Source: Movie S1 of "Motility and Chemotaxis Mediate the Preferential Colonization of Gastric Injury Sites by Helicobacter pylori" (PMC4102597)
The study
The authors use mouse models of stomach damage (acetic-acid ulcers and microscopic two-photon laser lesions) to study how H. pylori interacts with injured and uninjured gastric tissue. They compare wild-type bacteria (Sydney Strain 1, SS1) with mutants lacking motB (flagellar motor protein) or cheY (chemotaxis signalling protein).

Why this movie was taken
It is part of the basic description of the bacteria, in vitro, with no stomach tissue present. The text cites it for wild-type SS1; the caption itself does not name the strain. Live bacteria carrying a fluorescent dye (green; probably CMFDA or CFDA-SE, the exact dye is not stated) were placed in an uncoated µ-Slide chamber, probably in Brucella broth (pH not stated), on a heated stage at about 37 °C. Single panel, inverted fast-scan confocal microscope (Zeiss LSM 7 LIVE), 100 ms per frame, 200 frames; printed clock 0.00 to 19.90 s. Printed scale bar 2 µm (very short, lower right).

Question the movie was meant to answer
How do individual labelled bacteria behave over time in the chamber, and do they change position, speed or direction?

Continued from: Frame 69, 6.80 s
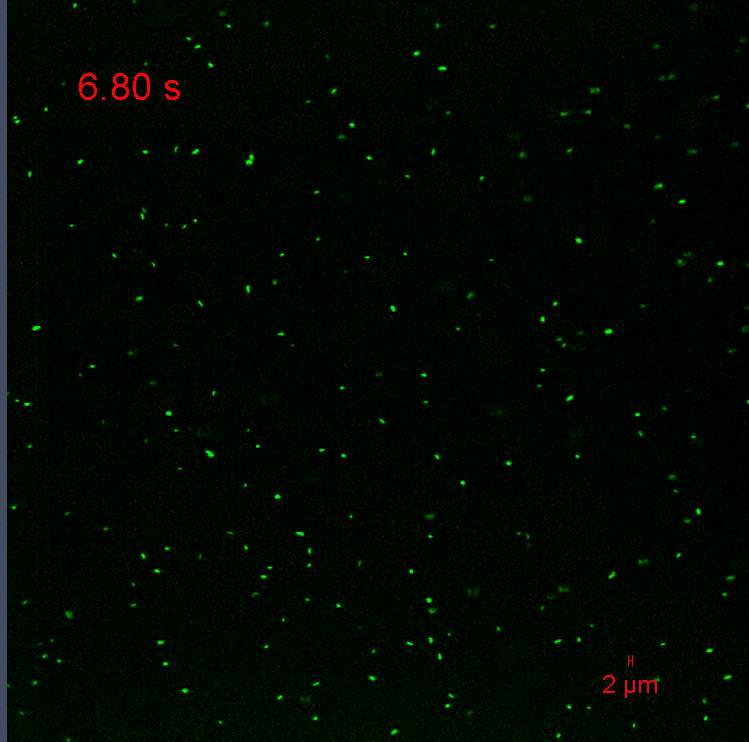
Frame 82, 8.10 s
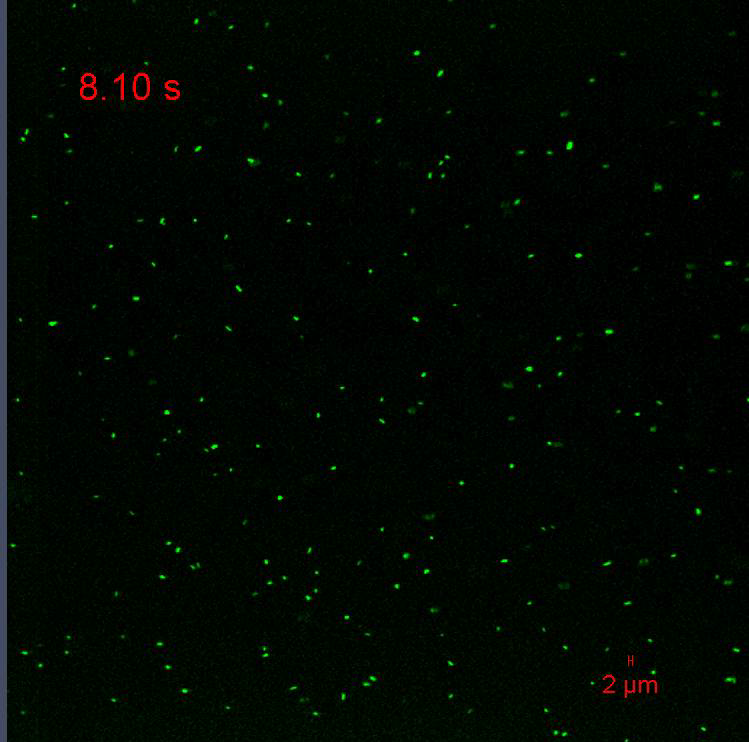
The swimmers' thrust now clearly outlasts whole circles. Below the stationary row's right-hand pair, the tightly looping rod makes more than one clockwise turn in 1.3 s, its axis rotating with its path. The loop is still about 4 µm wide and takes about 1 s, or roughly 13 µm/s, so this cell probably spends its thrust with almost no net travel. Below the row's left end, a fainter rod circles clockwise in a wider, 7 µm loop.

Two rods left of that loop approach, then part: one probably swings clockwise through a U-turn, while the other runs nearly straight at about 15 µm/s. Both are in focus, so focal depth alone does not separate curlers from straight runners; cell shape or thrust may matter too.

The swimmer that crossed the row's narrow left-end rod keeps going and curls clockwise before fading, confirming passage without capture. One of the right-hand pair blurs but stays beside its partner. I see no clear back-up, though brief reversals could be missed.

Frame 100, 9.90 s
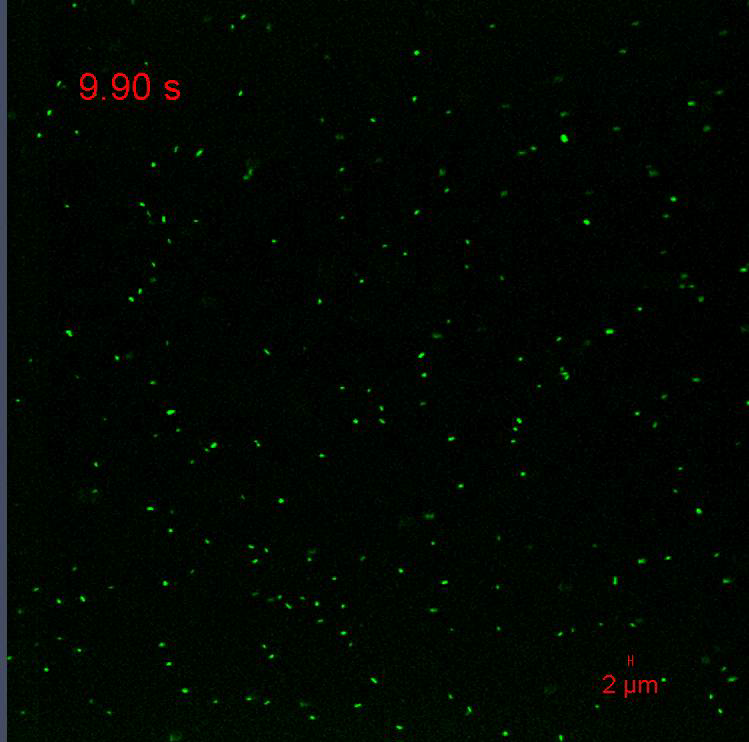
The circling cells now look like bacteria that stay at one depth while their flagella keep driving them, as expected for cells held beside a wall. In the upper right, three rods stay sharp as they turn clockwise at different scales. The brightest completes about one turn within roughly 6 µm and ends only about 3 µm from its start. To its right, another rod closes a loop about 11 µm wide in about 1.5 s, at 20-25 µm/s. A third swings almost full circle along a wider, open path, ending about 13 µm away.

Below them, a horizontal rod keeps both its position and angle for 1.8 s. Brownian motion should have rotated a free cell noticeably, so this one is probably firmly attached. By contrast, the stationary row's right-hand pair has apparently shifted about 4 µm together while blurring, so it is probably not anchored. I see no clear back-up, but brief reversals could be missed.

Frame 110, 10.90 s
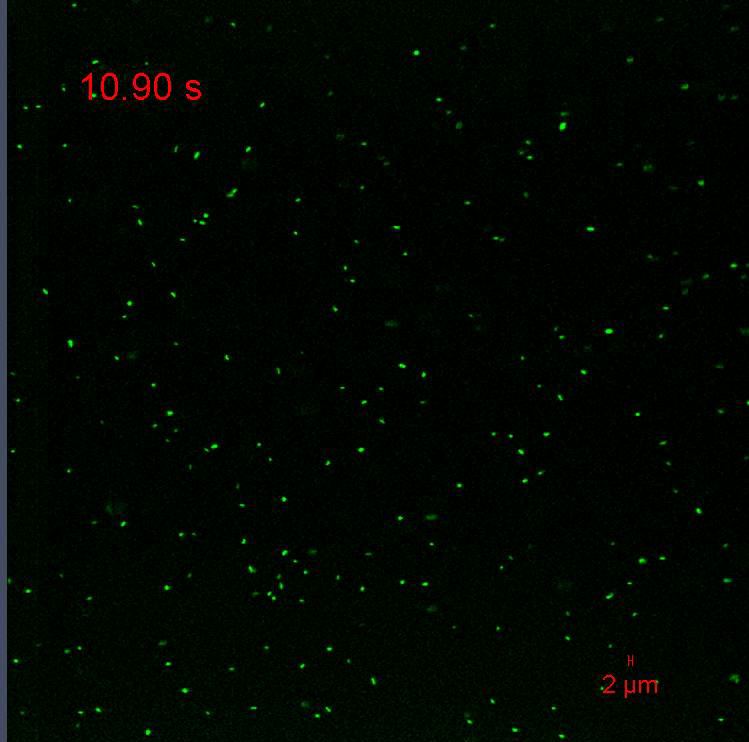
The bacteria now show most directly how a run changes with depth. At the left of the field, a blurred swimmer sharpens while heading almost straight at roughly 35-40 µm/s. About 0.3 s after reaching focus it begins a clockwise hook well past a right angle, with no obvious slowing. That is what a cell reaching a nearby wall should do, so it supports wall drag, although the wall itself is unseen.

Not all cells there agree. At least four others turn clockwise, two through about a U-turn. Among them, one bright rod bends counterclockwise by about 80° over 1 s at roughly 35 µm/s. It starts turning while still about 15 µm from the neighbour it later runs beside, so a close pass cannot explain the whole turn. Its path, speed and brightness suggest it is the same cell that bent counterclockwise at 4-5 s, still holding that handedness. The opposite motor mode is possible, but I saw no switch into it.

Two others pass almost head-on at 10.10 s and separate, again without capture. I see no clear back-up along a path.

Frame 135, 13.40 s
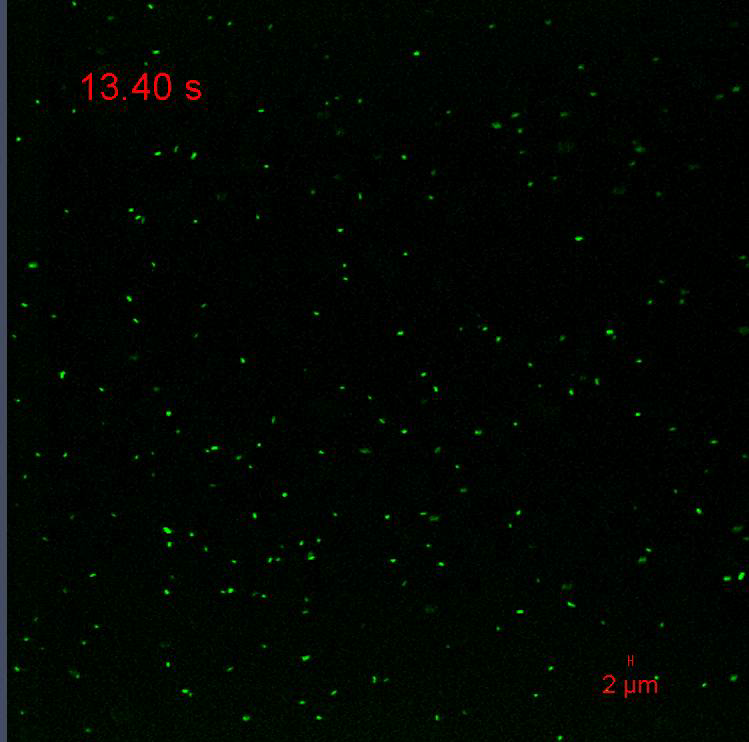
The swimmers now show runs that stay steady for over two seconds, the best evidence so far against frequent CheY-linked reversals. In the upper left, three cells can be followed through smooth clockwise arcs. One makes a U-turn about 14 µm wide at roughly 11 µm/s, a second turns about 125° at 15 µm/s, and a third swings around a stationary rod at 18 µm/s without being captured. Each covers similar ground per unit time, whereas even a short reversal should have cut its progress. The flagella probably ran in one mode throughout.

Curvature can still change within one cell. Near the centre, a bright swimmer makes most of a tight clockwise loop about 5-8 µm wide, runs almost straight for over a second, then loops again, each time leaving on a new heading without a back-up. A changing distance from the wall is one possible cause.

Two cells curve steadily the other way: a bright rod at about 30 µm/s turns counterclockwise by roughly 150° in 2 s and is probably the earlier exception, and a cell lower down circles counterclockwise at 15 µm/s in a loop about 20 µm wide.

Another rod advances almost straight at only about 5 µm/s while its stationary neighbour stays put, so this is weak propulsion, not flow. Several cells keep their place for 2.5 s, and two barely change angle, so those are probably attached.

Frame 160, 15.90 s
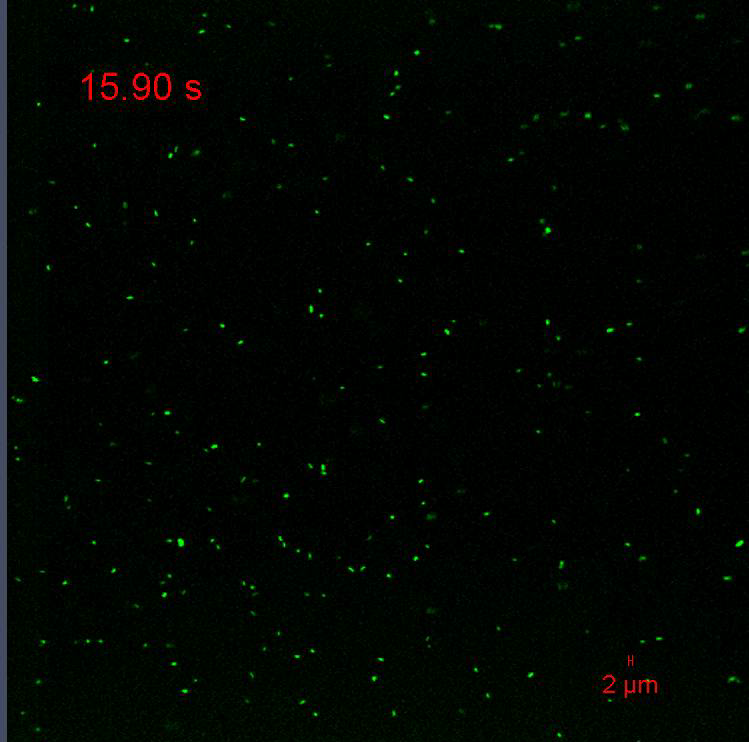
The swimmers now show that steady thrust can accompany very different path curvatures. In the lower left, an unusually bright rod, perhaps a dividing cell or a joined pair, makes about one clockwise circle roughly 10 µm wide at about 14 µm/s. Right of centre, another advances only about 7 µm/s, in nearly equal steps for 2.5 s, while bending clockwise by about 40°. Between them, a cell circles clockwise nearly twice within a loop about 7 µm wide, at about 15 µm/s, so it spends its thrust almost in place. None shows a stall or back-up, so prolonged single-mode motor rotation is likely.

A minority keep the opposite handedness. At the left edge, one rod makes a counterclockwise U-turn about 20 µm wide at 15 µm/s, and the fast rod that bent counterclockwise above keeps curving that way at about 30 µm/s. Both are smooth arcs held for seconds. These opposite turns are wide, while the tightest loops are clockwise, so the two groups may differ in more than motor mode, for example in body shape or distance from the wall.

At least five neighbours keep both place and angle throughout, so they are probably attached.

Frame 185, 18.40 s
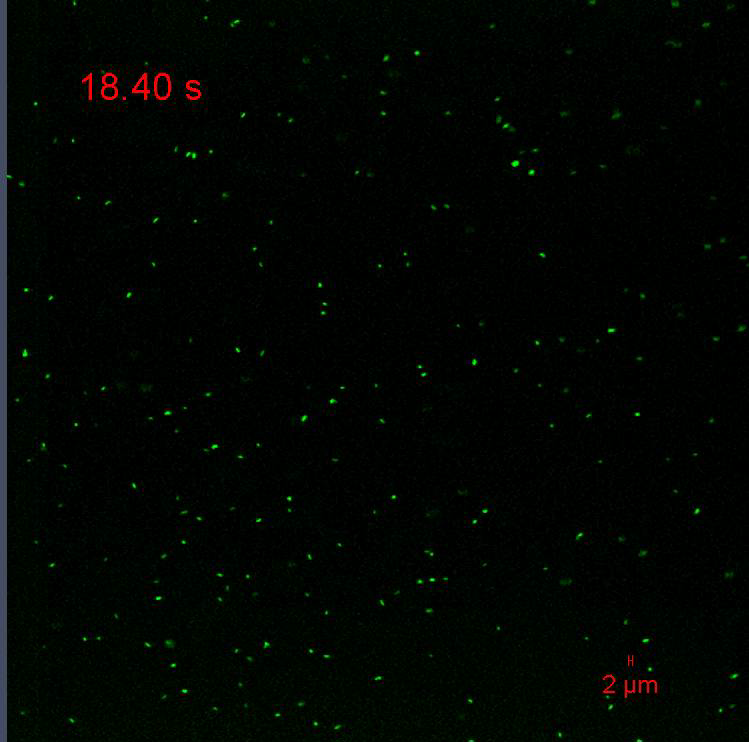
The swimmers keep their thrust and handedness through whole circles. In the upper left, a bright rod leaves the side of the narrow, attached rod, swings clockwise around a loop nearly 20 µm wide, passes that rod again and ends beside its pivoting neighbour, at a steady 20 µm/s. Below it, another rod closes a clockwise circle about 10 µm wide in 2.5 s at roughly 13 µm/s, ending within about 3 µm of its start. A third bends clockwise by nearly 120° at 15 µm/s. None shows a stall or back-up, which again suggests long single-mode motor rotation beside a wall, though a very brief reversal could be missed.

A bright, sharp neighbour runs almost straight at about 18 µm/s for 1.7 s. Since its speed is similar, speed alone cannot set curvature; wall distance or cell shape probably contributes.

Several rods stay in place. The pivoting neighbour, blurred at first, sharpens and turns on the spot, suggesting a loose tether, and shifts only slightly as the swimmer returns. Whether the swimmer sticks there is not yet clear.

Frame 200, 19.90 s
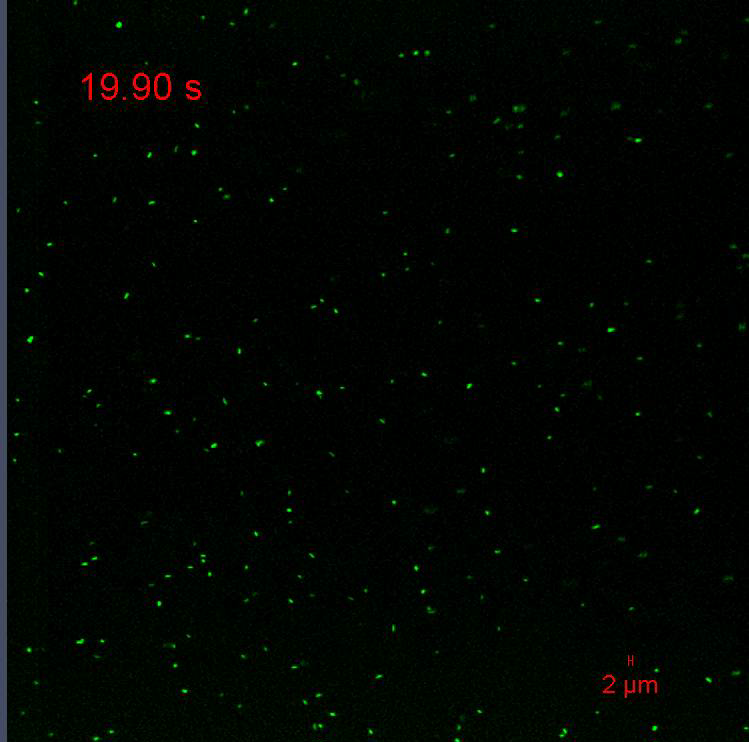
The swimmers end the movie as individuals, each powering its own run. Near the centre, two pass closely at about 18.6 s, then separate. One bends clockwise through about 110° at a steady 18 µm/s, while the other heads the opposite way almost straight at about 8 µm/s. The bright rod in the upper right makes a clockwise U-turn at roughly 30 µm/s, brushes past a slower cell, then blurs, probably leaving focus.

Below them, an isolated rod bends counterclockwise by about 45° over 1.5 s, advancing evenly at 10-11 µm/s. It is probably the cell that made a full counterclockwise circle by 5.30 s, and at least two others still turn that way, including the fast one. Such lasting opposite handedness fits the opposite motor mode or a different cell geometry; rotational diffusion would not keep one sign for so long.

The touching pair in the upper left has come apart, leaving one cell in place, so the swimmer did not stick there.

Throughout the movie I saw no definite back-up. Motor-driven swimming is clear, but CheY-dependent switching remains unresolved without a gradient or the mutants.

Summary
*H. pylori* swims by turning its polar flagella, while CheA/CheY signalling is known from other work to control reversals. Here the bacteria swam individually throughout. By 0.50 s neighbours held different headings at about 15-30 µm/s, so the flagella, not flow or Brownian motion, drove them. Cells entered and left focus from 0.50 s, showing travel in depth.

From 1.60 s most clearly curved paths bent clockwise, about twelve to one among cells followed for at least 1.5 s. Some cells circled, as at 5.30-8.10 s, so they swam hard with little net travel. At 10.90 s one cell began to curl shortly after it came into focus. A nearby wall probably bends these paths by unequal drag on body and flagella, although the wall is unseen. Some cells ran straight, and a persistent minority turned counterclockwise, some through full circles (as by 5.30 s).

Crossing cells generally separated without lasting capture. Other rods kept their place. One narrow rod in the stationary row has nearly the same position and angle at 0.00, 2.70, 5.30, 9.90 and 19.90 s, so it is probably attached. Its neighbour pivots within about 4 µm, which fits a loose tether.

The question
The movie answers this clearly for position and direction, but only partly for speed and its control. Over half of the tracked bacteria swim under their own power at any moment, at roughly 5-35 µm/s, and about a third stay in place (0.00-0.50 s), some to the end. Swimmers change direction mainly by smooth arcs, up to complete circles (3.20, 4.70, 8.10, 9.90 and 18.40 s). Most kept a fairly even speed, but one halted for 0.4 s, pivoted and swam back (1.60-2.20 s), and another slowed almost to a stop at 2.70 s. Speeds are rough because the scale bar is tiny. I saw no definite reversal, but brief ones could be missed. Without *motB* or *cheY* mutants, the movie does not test those genes' roles.

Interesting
1. Shared clockwise circling. It probably reflects swimming beside a wall and could hold bacteria near a surface. In *H. pylori* near glass, clockwise circles mark cells whose flagella trail and push (PMC7834020); that reading carries over only if the wall and viewing side match. I am confident of the bias and moderately of the cause. Tracking cells in 3D at the floor, ceiling and mid-depth would test it: handedness should flip between walls, and circling should vanish mid-depth.

2. Smooth runs without back-up, plus a lasting counterclockwise minority. At 37 °C most cells of another *H. pylori* strain switched modes even in short tracks (PMC7834020), so the lack of clear reversals here is unexpected; strain, medium or the dye could matter. The counterclockwise cells (4.70-5.30, 10.90, 13.40, 15.90 and 19.90 s) may be swimming flagella-first, but that mode is slower in the other work and one of these cells is among the fastest here. My confidence is low. Faster imaging with labelled flagella, comparing wild type and *cheY*, would show flagellar orientation and any switches.

3. A persistent stationary minority among swimmers. Attachment, motor failure or death could each contribute. Attachment is likely for rods with fixed angles, less so for the pivoting ones. Gentle flow, a passivated floor, a viability dye and the *motB* mutant would separate these.

